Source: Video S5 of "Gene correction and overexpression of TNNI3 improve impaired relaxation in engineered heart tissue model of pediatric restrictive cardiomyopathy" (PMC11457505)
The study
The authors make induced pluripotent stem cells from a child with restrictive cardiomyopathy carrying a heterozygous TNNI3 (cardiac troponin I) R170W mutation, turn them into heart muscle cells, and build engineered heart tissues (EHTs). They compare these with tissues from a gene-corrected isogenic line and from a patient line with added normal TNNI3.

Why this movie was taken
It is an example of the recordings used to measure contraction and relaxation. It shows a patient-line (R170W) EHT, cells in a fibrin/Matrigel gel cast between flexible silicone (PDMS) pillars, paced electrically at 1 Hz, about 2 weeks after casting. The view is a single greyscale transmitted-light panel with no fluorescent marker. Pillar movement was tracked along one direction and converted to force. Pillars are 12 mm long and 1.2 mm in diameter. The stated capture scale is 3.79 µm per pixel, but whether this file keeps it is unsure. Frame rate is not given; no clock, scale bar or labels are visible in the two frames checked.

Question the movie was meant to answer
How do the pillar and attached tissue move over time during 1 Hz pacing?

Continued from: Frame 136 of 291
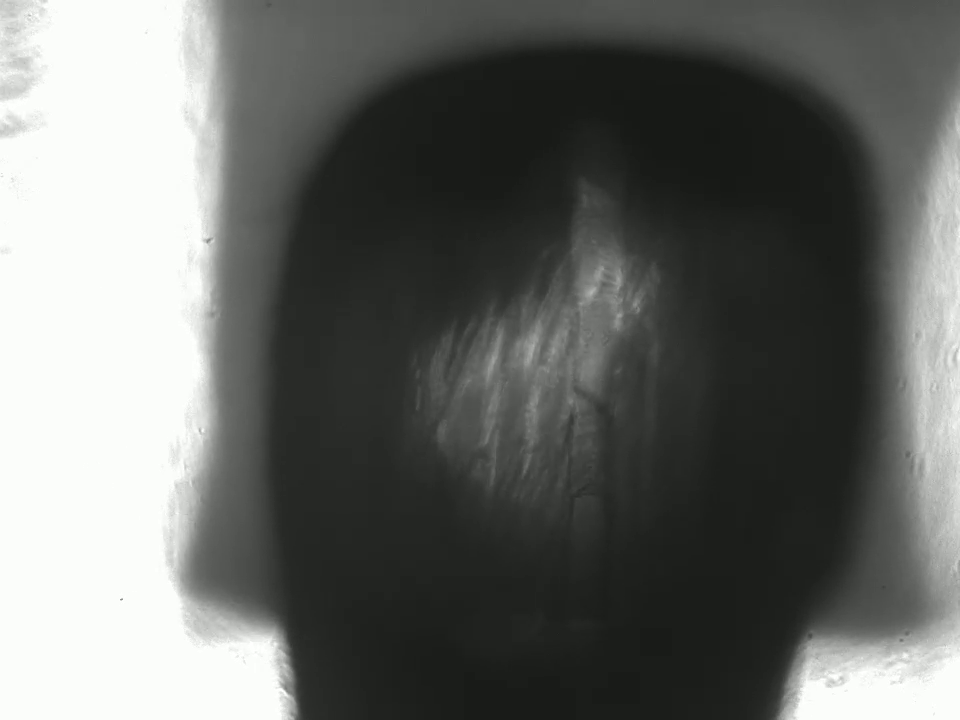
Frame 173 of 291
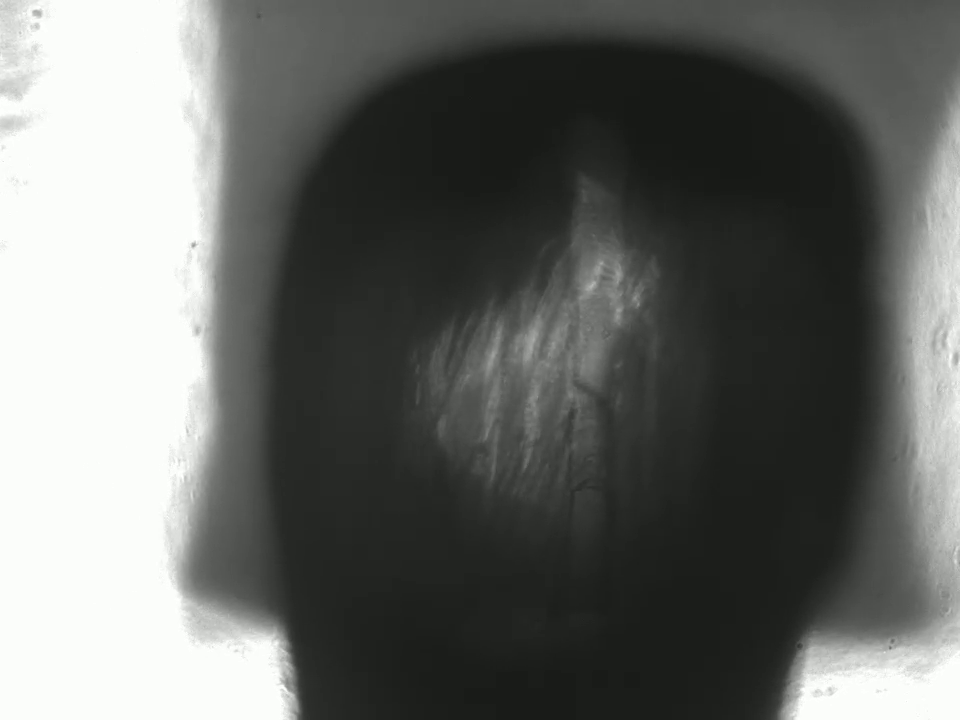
The engineered muscle completes its fifth twitch, rests, and fires a sixth, so the current frame catches it partway through relaxation. The bright strip and cracks sit about as far along at 142 as at 136, but on opposite sides of a peak passed around 139 to 140. They are mostly back toward the rounded end by 148, and at rest through 155 and 161. They are close to their furthest by 167, peak a frame or two later, and by 173 have given back about half of that.

In other cardiac muscle, calcium rises and falls ahead of force, so equal pull at 136 and 142 probably reflects different states: calcium activating troponin in the first, lingering cross-bridges with calcium already falling in the second.

The sixth onset falls between 161 and 167, keeping the roughly 30-frame spacing, and the tissue reaches the same rest position. Regular capture thus continues, with no visible build-up of tension between beats. Loose particles keep drifting while tissue and shoulders show little net sideways shift.

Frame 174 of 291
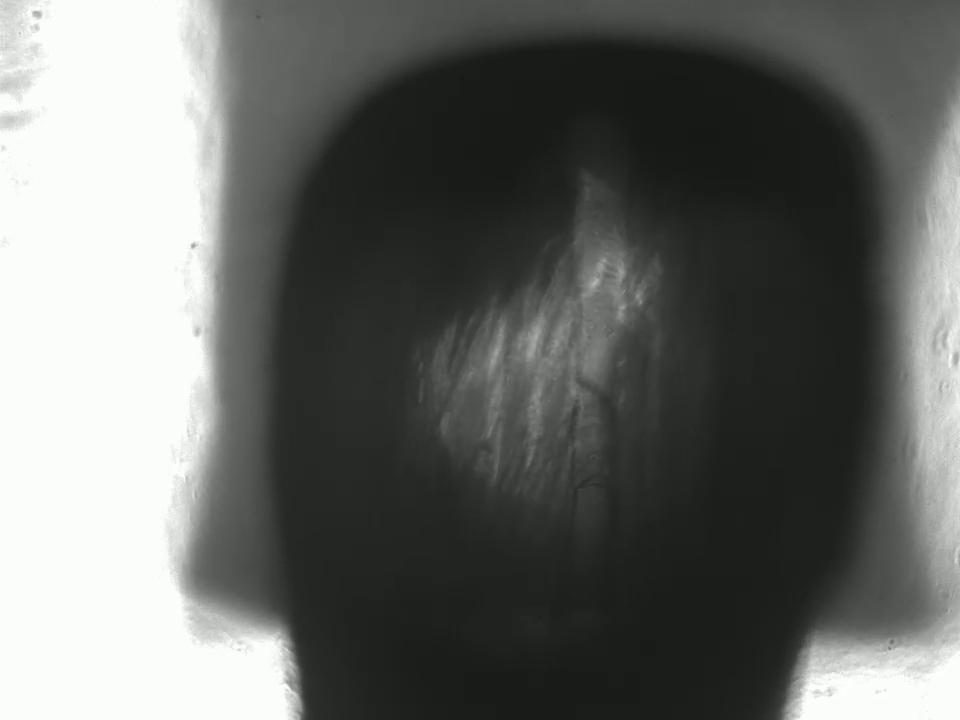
The engineered muscle keeps relaxing from its sixth twitch and is carried sideways in the same frame. Its streaks, bright strip and cracks slip a step toward the rounded end with their spacing roughly kept, as expected if calcium is still falling, troponin I is blocking more actin, and the bent pillar pulls the muscle out against fewer cross-bridges. Partial release again falls about 30 frames after the matching phase of the previous beat.

The sideways step is slightly larger than the axial one, and the edges of the exiting band shift with it. The shoulder nearest the trackable edge follows about half as far and does not move along the band, much as at frame 85. The support again seems to take part, with the flexible pillar and muscle swinging further than their base; an outside disturbance of the holder would do this. Off-axis recoil alone would not move the base. One frame cannot separate these fully or show an R170W effect.

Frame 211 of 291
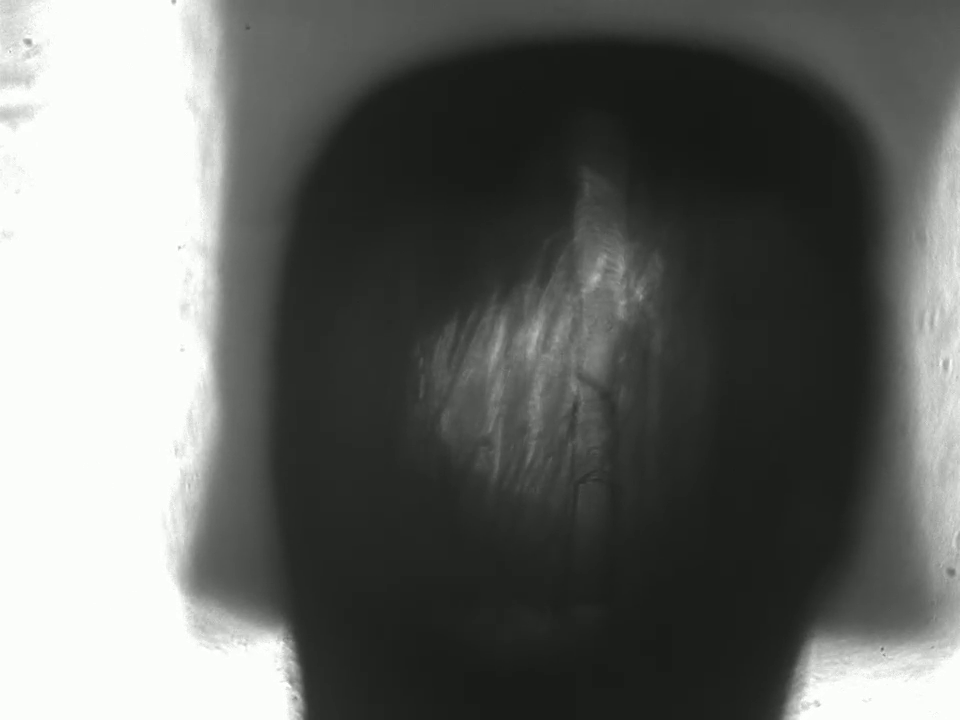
The engineered muscle completes its sixth relaxation, rests, and runs through a seventh twitch, so the current frame catches it again very near its resting length. The streaks and cracks are back toward the rounded end by frame 180 and hold there at 186. They are already partway toward the exiting band at 193 and furthest among the sampled moments at 199. Most of that pull is gone by 205, with only a small further return by 211.

Frames 135 and 193 both catch the upstroke partway, two beats apart, which puts the cycle near 29 frames and supports regular pacing capture. The large loss between 199 and 205, followed by a small tail, fits cross-bridges detaching as calcium falls and troponin I blocks actin again, helped by recoil of the bent pillar. The slight residue at 211 may be late relaxation, but is too small to distinguish from drift, and is no measure of R170W. Little net sideways movement remains.

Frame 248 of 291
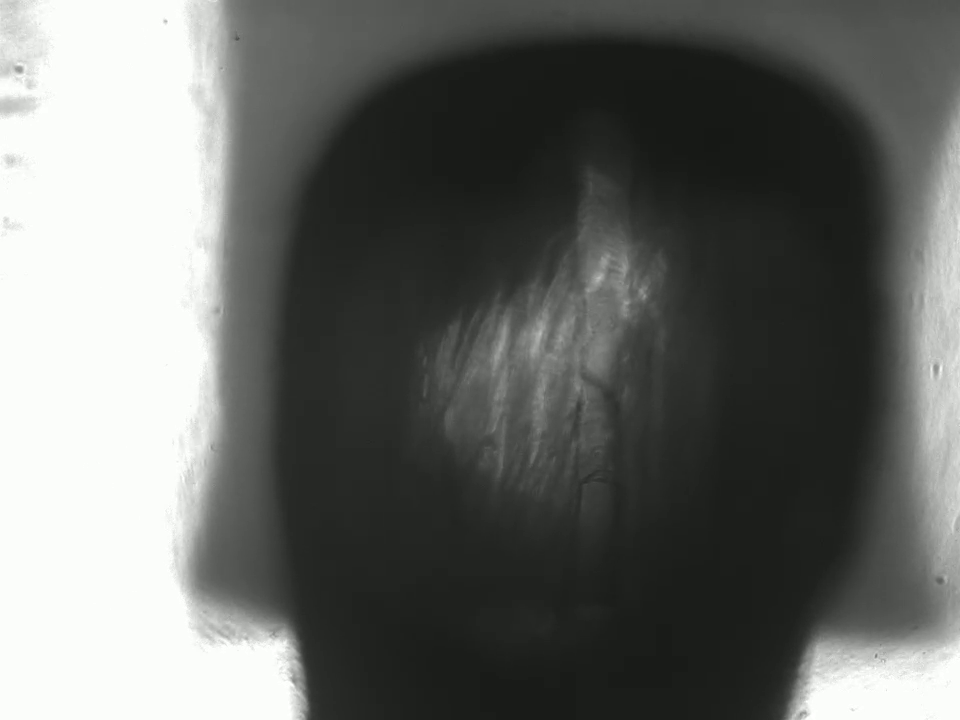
The engineered muscle completes an eighth twitch and returns to rest, so the current frame lies between beats. The central strip and cracks are still at rest at frame 217, clearly pulled toward the exiting band by 223, and at the end of a brief plateau of full pull at 229. Most of that pull is released by 236, and they hold nearly still along the band at 242 and 248. The timing again fits a cycle near 29 frames, with 223 on the upstroke as calcium presumably activates troponin. At 229 the most cross-bridges are probably pulling and the pillar is most bent, although calcium may already be falling. Their detachment, as troponin I blocks actin again, then lets the pillar pull the muscle out to about its earlier axial rest position, with no visible build-up of tension.

Tissue and shoulders end slightly displaced sideways together, while loose particles in the medium drift the opposite way. This argues against simple drag by that flow and favours movement of the pillar holder, separate from contraction.

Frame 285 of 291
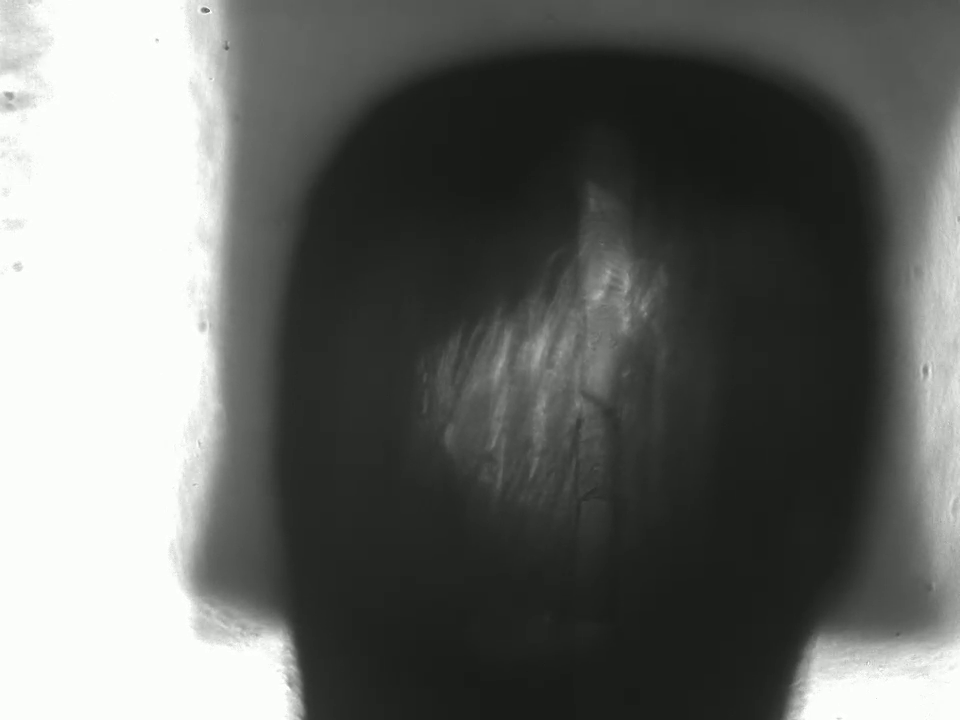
The engineered muscle runs through a ninth twitch, relaxes, and fires a tenth, so the current frame catches it strongly contracted. At 248 the tissue was on the verge of its next beat: by 254 the central strip and cracks are already most of the way toward the exiting band. They are furthest at about 257, and at 260 have come back to roughly where they were at 254. They are nearly back by 267, rest at 273 and 279, and by 285 are pulled almost to the previous peak, further than at 254.

The pull takes about seven frames from rest to peak, whereas release takes about ten to leave only a small remnant. Calcium probably recruits cross-bridges quickly, then detachment and troponin I's block of actin let the bent pillar recoil more gradually. That asymmetry is common in cardiac muscle and does not by itself indicate an R170W defect.

Spacing stays near 29 frames, and the tissue returns to the same axial rest between beats, so regular pacing capture persists without visible fatigue or accumulating tension. The shoulders' lower edges again barely follow.

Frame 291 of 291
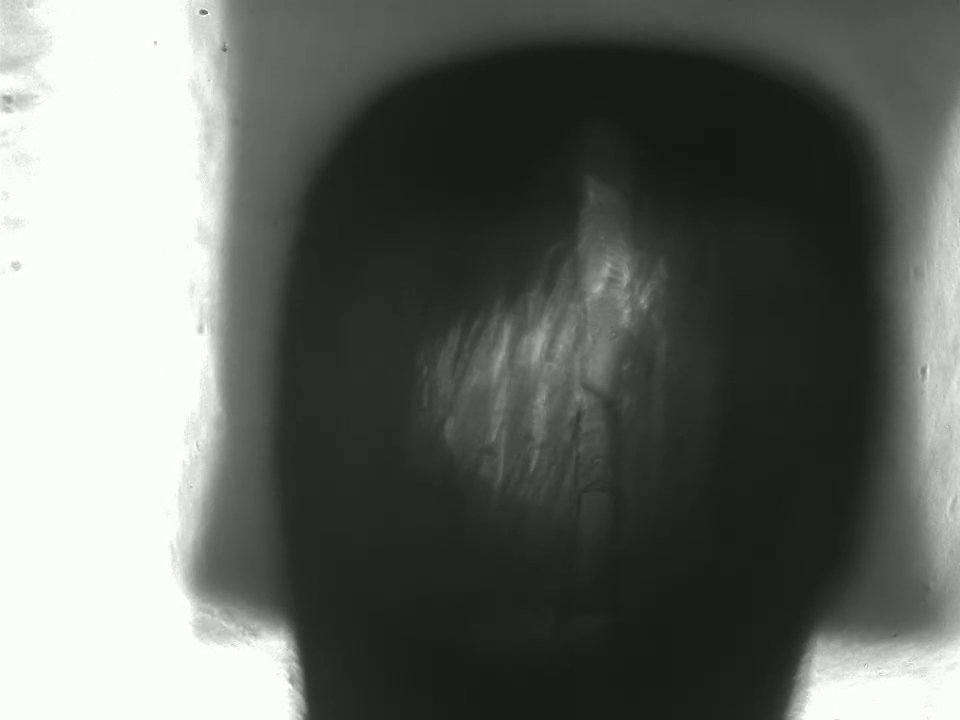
The engineered muscle passes from the peak of its tenth twitch into relaxation, and the recording ends with about half of the pull still held. The streaks, cracks and bright strip hardly move over the first couple of frames, reaching their furthest at about 287, then slip back toward the rounded end through frame 291, keeping their spacing. This matches the hold and release of earlier twitches. Calcium is probably falling, so troponin I can block more actin, cross-bridges detach faster than they form, and the bent pillar draws the muscle out.

The shoulders stay almost still along the band while the tissue returns, so relaxation is not a whole-image shift.

Ten twitches, about 29 frames apart, suggest roughly ten seconds of regular 1 Hz capture. The excursion stays nearly the same from beat to beat and the tissue repeatedly paused near the same axial rest, without visible fatigue or fused beats. Whether R170W slows release or raises resting tension needs calibrated traces and replicate comparison with isogenic tissue.

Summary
Heart muscle cells in this R170W tissue pull on a flexible pillar through the fibrin/Matrigel gel. In each beat, calcium presumably binds troponin C, troponin I releases actin and cross-bridges form. As calcium falls, troponin I blocks actin again and the bent pillar helps re-lengthen the muscle. None of these molecules is visible; the movie shows only the resulting movement.

The tissue made ten twitches about 29.4 frames apart, starting near frames 15, 44, 75, 104, 134, 163, 192, 221, 251 and 280 and peaking six to eight frames later. If pacing was 1 Hz, this is roughly ten seconds at about 29 frames per second. Each pull was quick, held briefly and was released more gradually. The excursion stayed nearly constant and the muscle returned near the same axial rest position (frames 42, 102, 131, 186, 248) without visible fatigue or fused beats; the recording ended mid-relaxation. Separately, tissue and support swung sideways, mainly around frames 59–73, settled back slightly, and later crept a little further.

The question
Mostly answered for movement. The visible tissue end moves toward the exiting band in each beat and then returns, with one twitch per expected pulse. Frames 74–94 and 103–121 show pull, hold and return; frames 42, 102 and 248 show rest. From rest to peak the centre of the tissue, over the pillar tip, moves about 16 pixels, or about 60 µm if the stated scale survives. The 10–90% rise takes about 4.5 frames and the 90–10% return about 7.5, near 0.15 and 0.25 s at 1 Hz. A few repeated and skipped pictures make single-frame rates unreliable.

The pillar is embedded in the tissue, so its bending is inferred. Without a clock, stimulus marker or known frame rate, 1 Hz cannot be checked independently. The study's matching isogenic recording, tracked the same way, has nearly the same period, an excursion of about 15 pixels and a 90–10% return of about 7.6 frames. This single pair shows no clear slowing of release, but force, resting tension and any R170W effect need calibrated traces from replicate tissues.

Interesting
First, the sideways displacement between frames 1 and 69, about 29 pixels, exceeds the twitch. The shoulders share it, although they hardly follow the twitch. They are probably the base from which the pillar hangs, so a shift of the holder is likely. Some particles in view did not jump with it, which makes a shift of the whole dish unlikely. I am confident it is separate from contraction, but not of what moved the holder. Recording unpaced and blebbistatin-treated tissues with fixed reference marks, tracked in two dimensions, would test this.

Second, the streaks and cracks over the pillar move nearly as one (about 15–18 pixels), but the rounded outline moves only 10–12. In the isogenic recording, end and centre move almost equally. The far end here may stretch, or its edge may lie at a level where the pillar bends less. I am sure of the difference, not of its cause. Focusing through the tissue, whole-tissue strain mapping and α-actinin staining could show whether cells at the end are sparse, misaligned or simply constrained.

Third, release is slower than the pull and begins after a short hold (frames 109–117, 285–291). The isogenic recording shows the same asymmetry, so it does not by itself mark R170W; calcium removal, cross-bridge detachment, pillar recoil and immaturity are common to both. In skinned fibres R170W raises calcium sensitivity [PMC7077804], but the mixture of normal and mutant troponin I here may behave differently. Simultaneous calcium and force recording in patient, corrected and TNNI3-supplemented tissues, at several pacing rates, would separate these.

